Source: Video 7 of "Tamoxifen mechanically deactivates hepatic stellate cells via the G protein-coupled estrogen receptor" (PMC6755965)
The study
The authors culture primary, culture-activated human hepatic stellate cells (the fibroblast-like cells involved in liver fibrosis) and test how drugs acting on the G protein-coupled estrogen receptor (GPER) affect the cells' mechanical behaviour.

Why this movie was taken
It is one of a set of migration movies comparing control cells with cells given different treatments. Here the cells were treated for 72 h with G1, a synthetic GPER agonist (1 µM), and placed on a polyacrylamide gel of dual rigidity, with a soft-to-stiff gradient. Single panel, greyscale transmitted-light view; no fluorescent marker is mentioned. The bar under the image is a label: stiff is on the left, soft on the right, and the arrow points towards stiff. The printed clock runs from 00:00 to 06:00 over 25 frames, which fits hours:minutes with about 15 min between frames (the unit is not printed). No scale bar is shown.

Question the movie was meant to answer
How does a G1-treated cell behave on a stiffness gradient, and does it move in any particular direction relative to the gradient?

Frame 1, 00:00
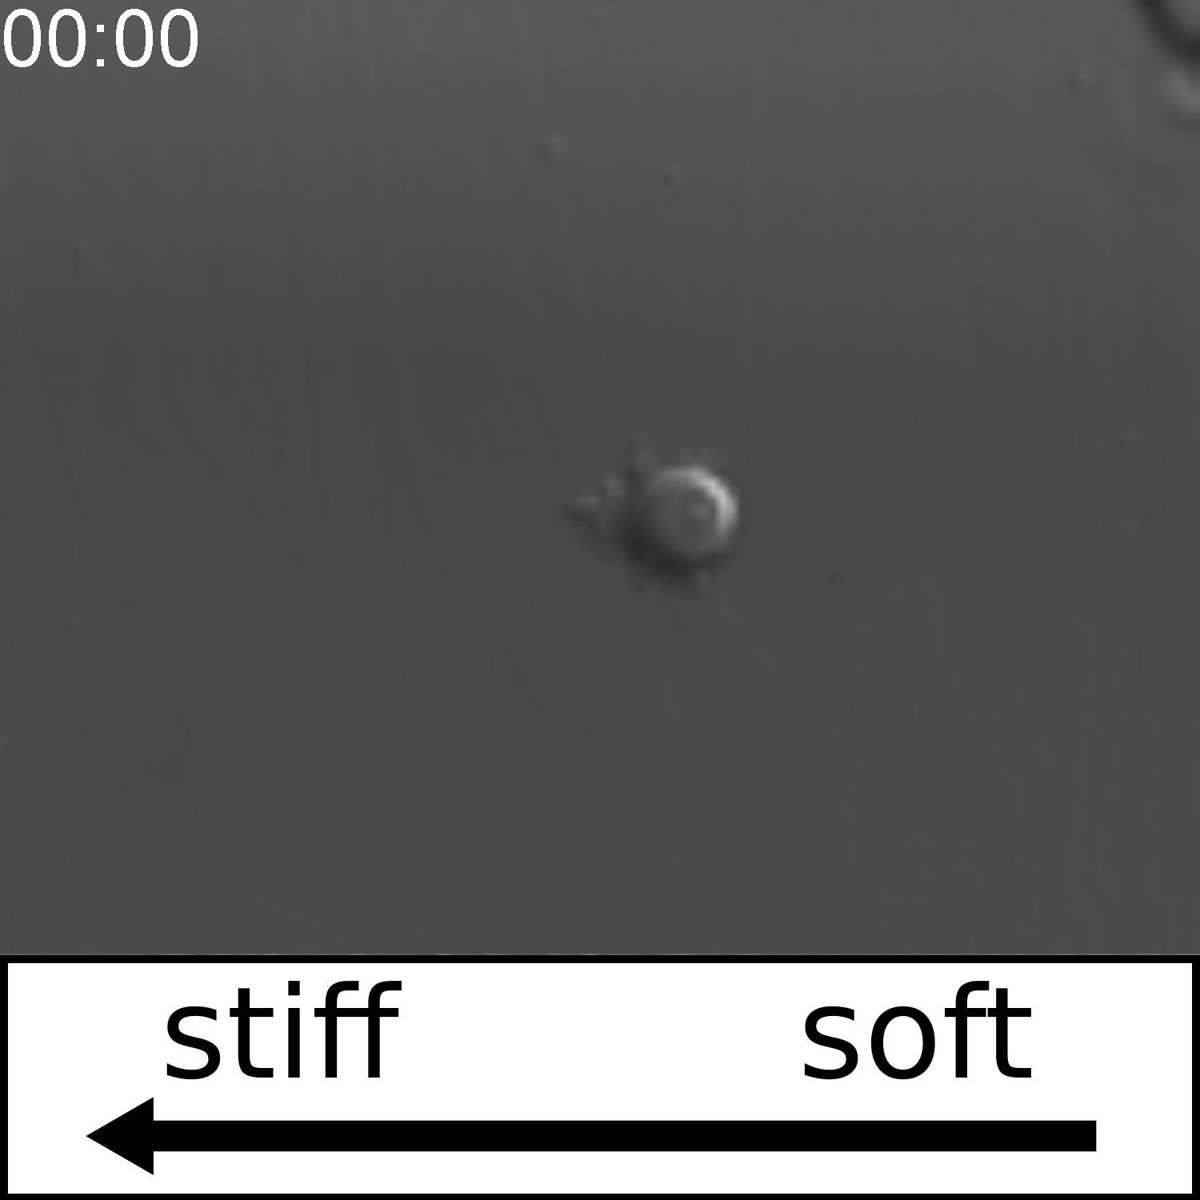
A single activated hepatic stellate cell is sitting on a gel that stiffens toward one side, after 72 h of exposure to the GPER agonist G1. Activated stellate cells are myofibroblast-like. They grip matrix through integrin adhesions and pull on it with actin and myosin II. In other mesenchymal cells, adhesions on stiffer matrix bear more force and mature more readily, so protrusions there tend to hold and the cell moves toward stiffness (durotaxis), a behaviour that could gather these cells in scarred liver. GPER signalling has been linked in other work to lower RhoA and myosin activity, so the experiment asks whether a G1-treated cell can still sense and follow the gradient.

At the start the cell is barely spread: its body is compact and domed, giving strong relief contrast, instead of flat and elongated as activated stellate cells usually are on rigid substrates. It does seem attached, since short, irregular protrusions extend from its base, the longest toward the stiff side. That asymmetry may be early probing or chance, and one frame cannot show migration. The rounding could reflect weak contractility, recent plating, a soft local gel or preparation for division, and only time will separate these.

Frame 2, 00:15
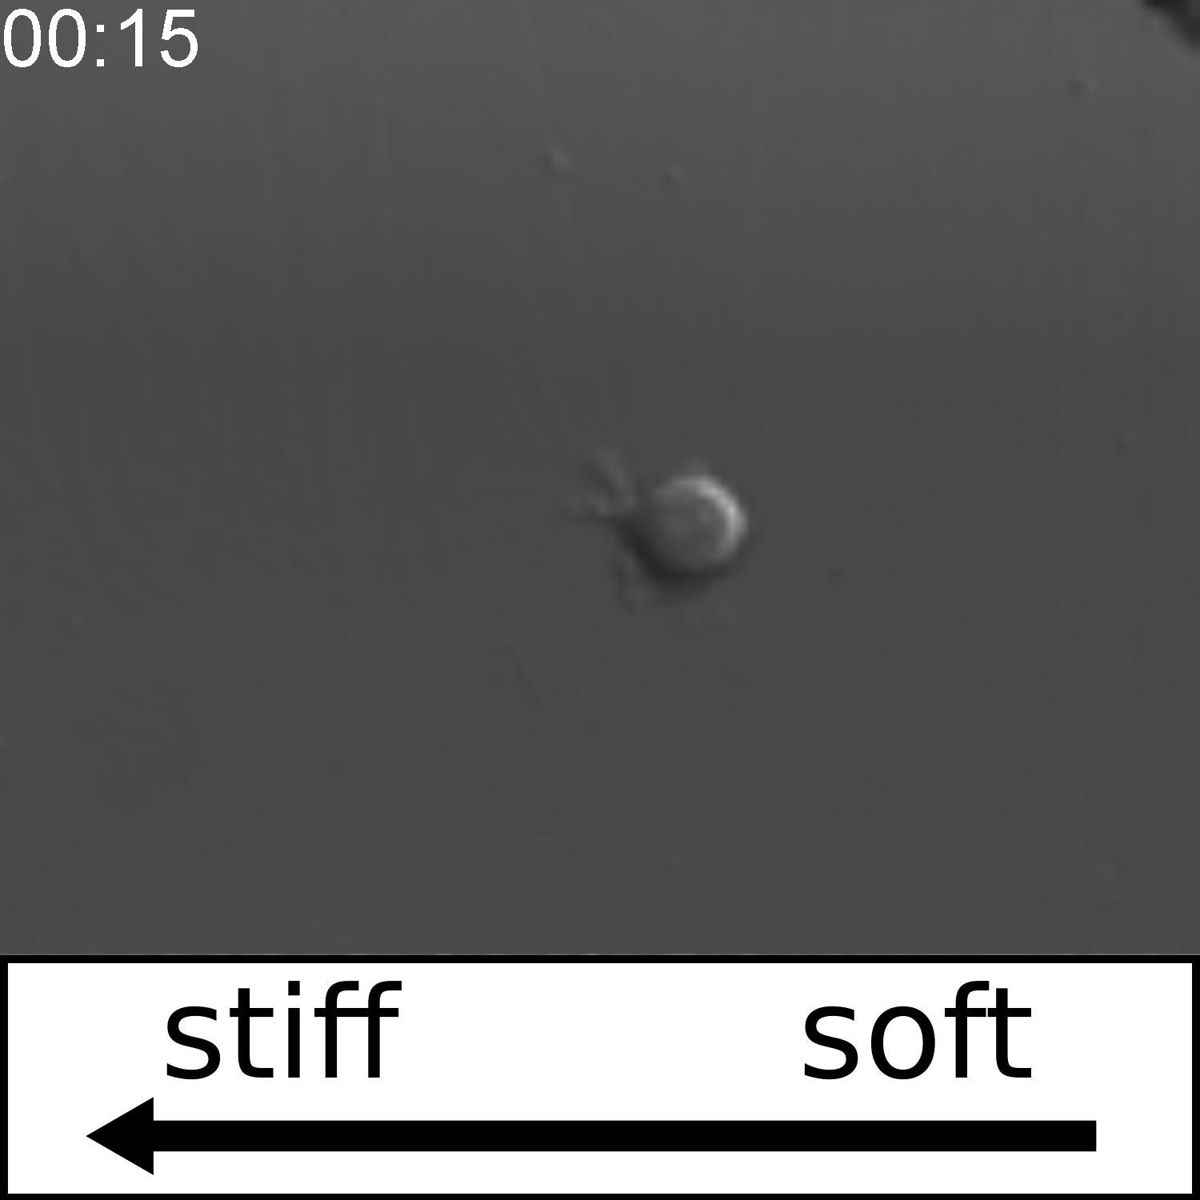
The cell is remodelling its protrusions without yet moving its body. Over 15 min, the projections facing the stiff side have rearranged into a small fork, and another short one now shows at the base, also on that side. The spikes seen earlier elsewhere around the base are gone or much reduced. The body nevertheless stays where it was, as an attached cell would and a loose one might not, so the turnover probably reflects actin polymerisation pushing out thin processes that retract when their adhesions fail to hold.

Traction from these processes is evidently not pulling the cell forward. The body stays rounded and shifts by only about a tenth of its diameter, mostly across the gradient and slightly toward soft. Weak myosin pulling after G1 would fit, but so would immature adhesions or slippage on a soft local gel, and this view cannot measure force. The bias of protrusions toward stiffness has now persisted across two frames, which makes chance slightly less likely, but protrusion alone is not durotaxis.

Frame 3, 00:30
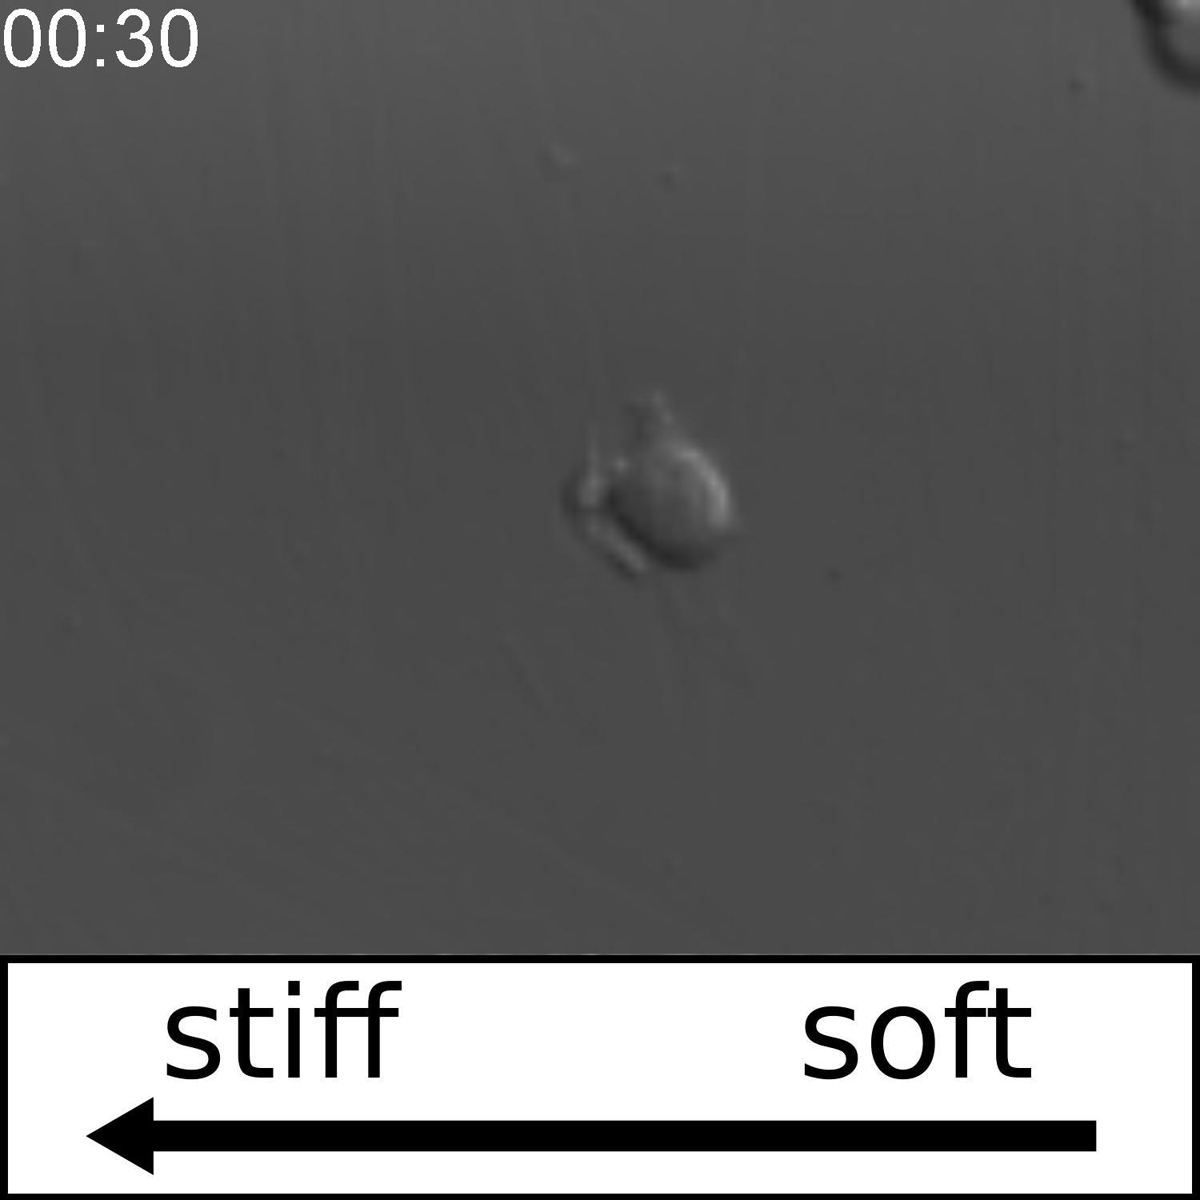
The cell is starting to spread and has taken its first small step, mainly across the gradient. The forked spikes have given way to a low, ruffled rim curving around the stiff-facing base, as though thin processes had broadened into a lamella, probably through branched actin growth. The body is now more oval with softer relief, which suggests it is flattening slightly and argues against rounding for division.

The body has shifted by roughly a quarter of its diameter while marks on the gel stayed nearly still, so the displacement belongs to the cell. It went about twice as far across the gradient as up it, and much of the movement toward stiffness only undoes the slip toward soft in the previous interval. A new tapered protrusion also points across the gradient. Some adhesions are therefore probably transmitting traction, but the step could equally be random spreading.

A second rounded cell has come further into view at the soft-side edge, too distant for contact, so the first cell is not strictly alone.

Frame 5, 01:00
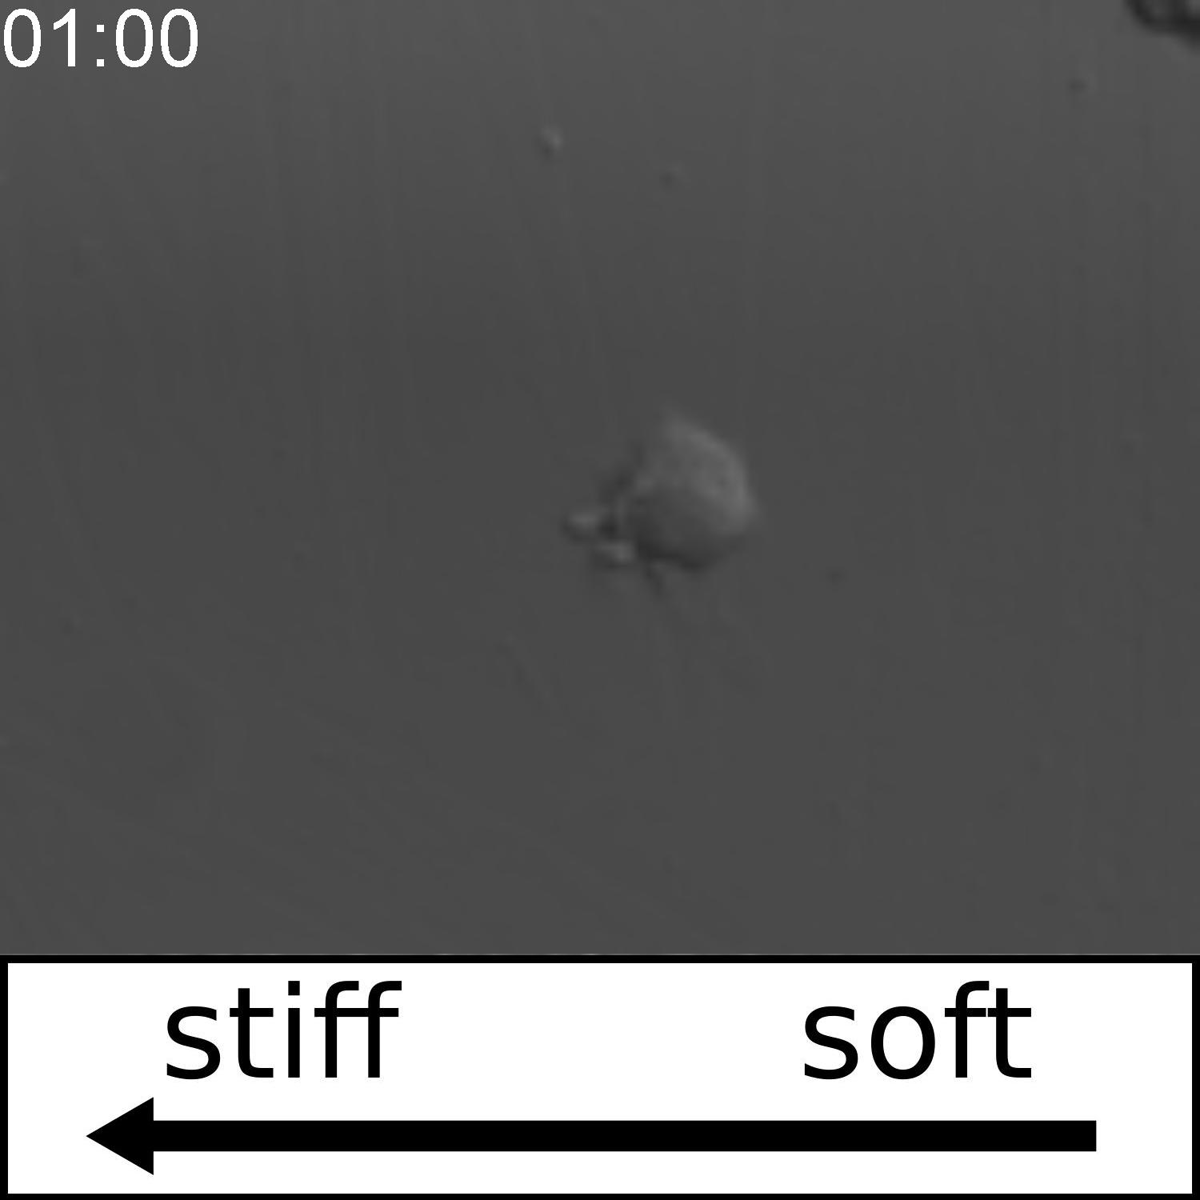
The cell is still probing toward stiffness without gaining ground. By 00:45 a splayed fan of fine processes had replaced the rim on the stiff-facing side, and by 01:00 it had collapsed to a few stubby knobs. The rim was therefore transient, not the stable lamella my last note suggested. The fine processes were probably actin-rich filopodia whose adhesions failed, though they could be retraction fibres left as the rim withdrew. The knobs may be retracting tips or small blebs.

The body has broadened, become more angular and lost relief, consistent with further slight flattening. Between the hour's midpoint and its end it shifted only about a seventh of its diameter, slightly toward soft, so the earlier step has not become directed migration. Weak traction after G1 remains possible, as does normal early spreading.

Several rounded neighbours appeared briefly on the soft side without contact; some background marks shifted with them and returned, so short displacements need caution.

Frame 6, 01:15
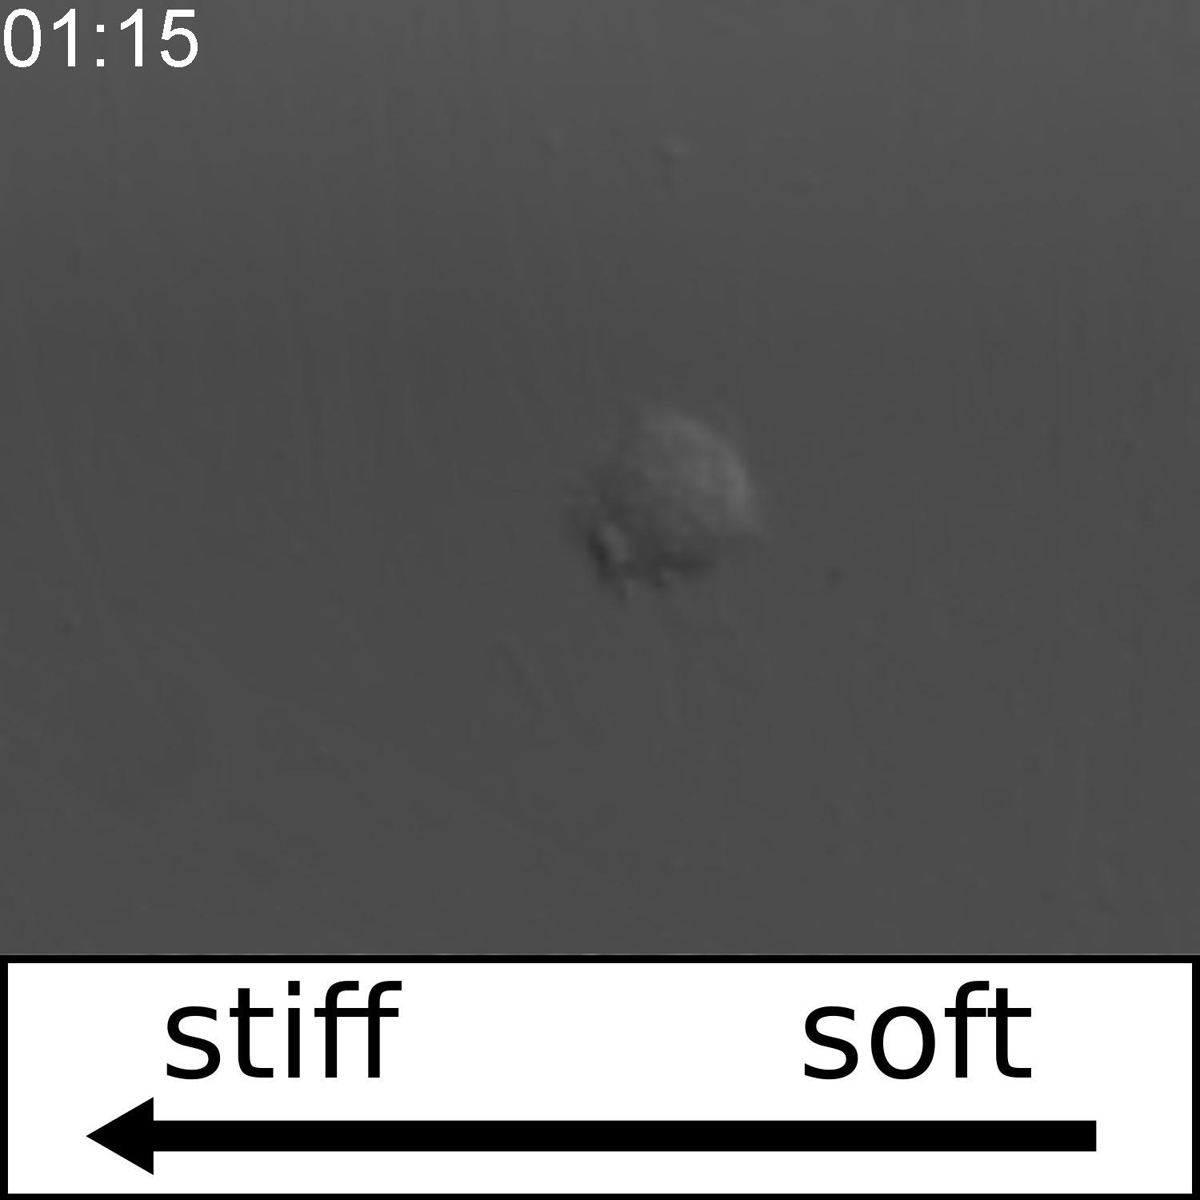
The cell has moved from probing to spreading, and it is flattening over ground its protrusions had already reached. The separate knobs on the stiff-facing side have been replaced by a broad, ragged margin continuous with the body, so the cell probably filled in between them with branched actin instead of simply withdrawing them. The body now covers a visibly wider area, has lost much of its domed relief and shows a finely granular surface, as expected if it is thinning. A slight focus change may exaggerate the softening, but not the wider outline.

The soft-facing edge has stayed almost in place beside a steady gel mark. The cell's centre therefore shifts slightly toward stiffness because the front widened, not because the rear let go. Migration would need myosin-driven rear retraction, which is not visible here. Low contractility after G1 could explain that, but so could ordinary early spreading, which usually precedes polarisation in fibroblast-like cells.

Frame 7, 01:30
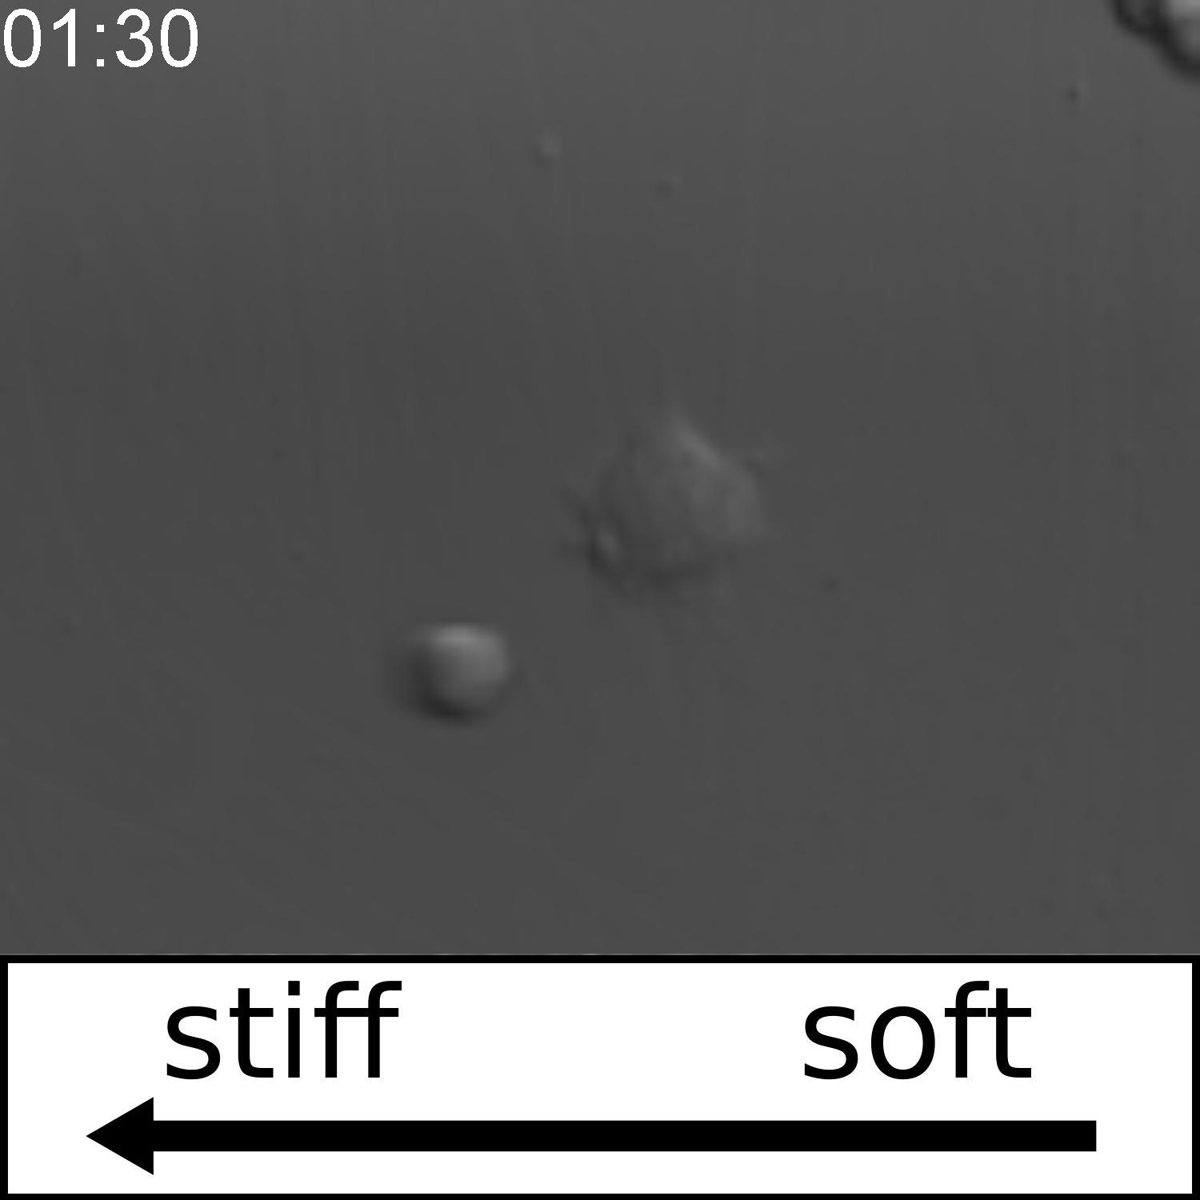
The G1-treated cell is still spreading, not migrating. Its dome has sunk until little relief remains, while its outline has grown only slightly and its centre has barely moved. It is probably thinning as adhesions around its margin hold and cortical tension relaxes, though part of its flattened volume may lie in a lamella too thin to see here.

Fine processes now radiate from the stiff-facing edge, and a few small ones have appeared on the soft-facing side, so the cell is probing both ways, though still more toward stiffness. One end has drawn into a blunt corner pointing across the gradient, which could be a local anchor under tension. None of this shows rear release.

A smooth, round cell has appeared on the stiff side where the gel was empty 15 min ago. With no visible protrusions or trail, it is probably a loosely attached or floating cell that drifted in, so its arrival is not evidence of durotaxis.

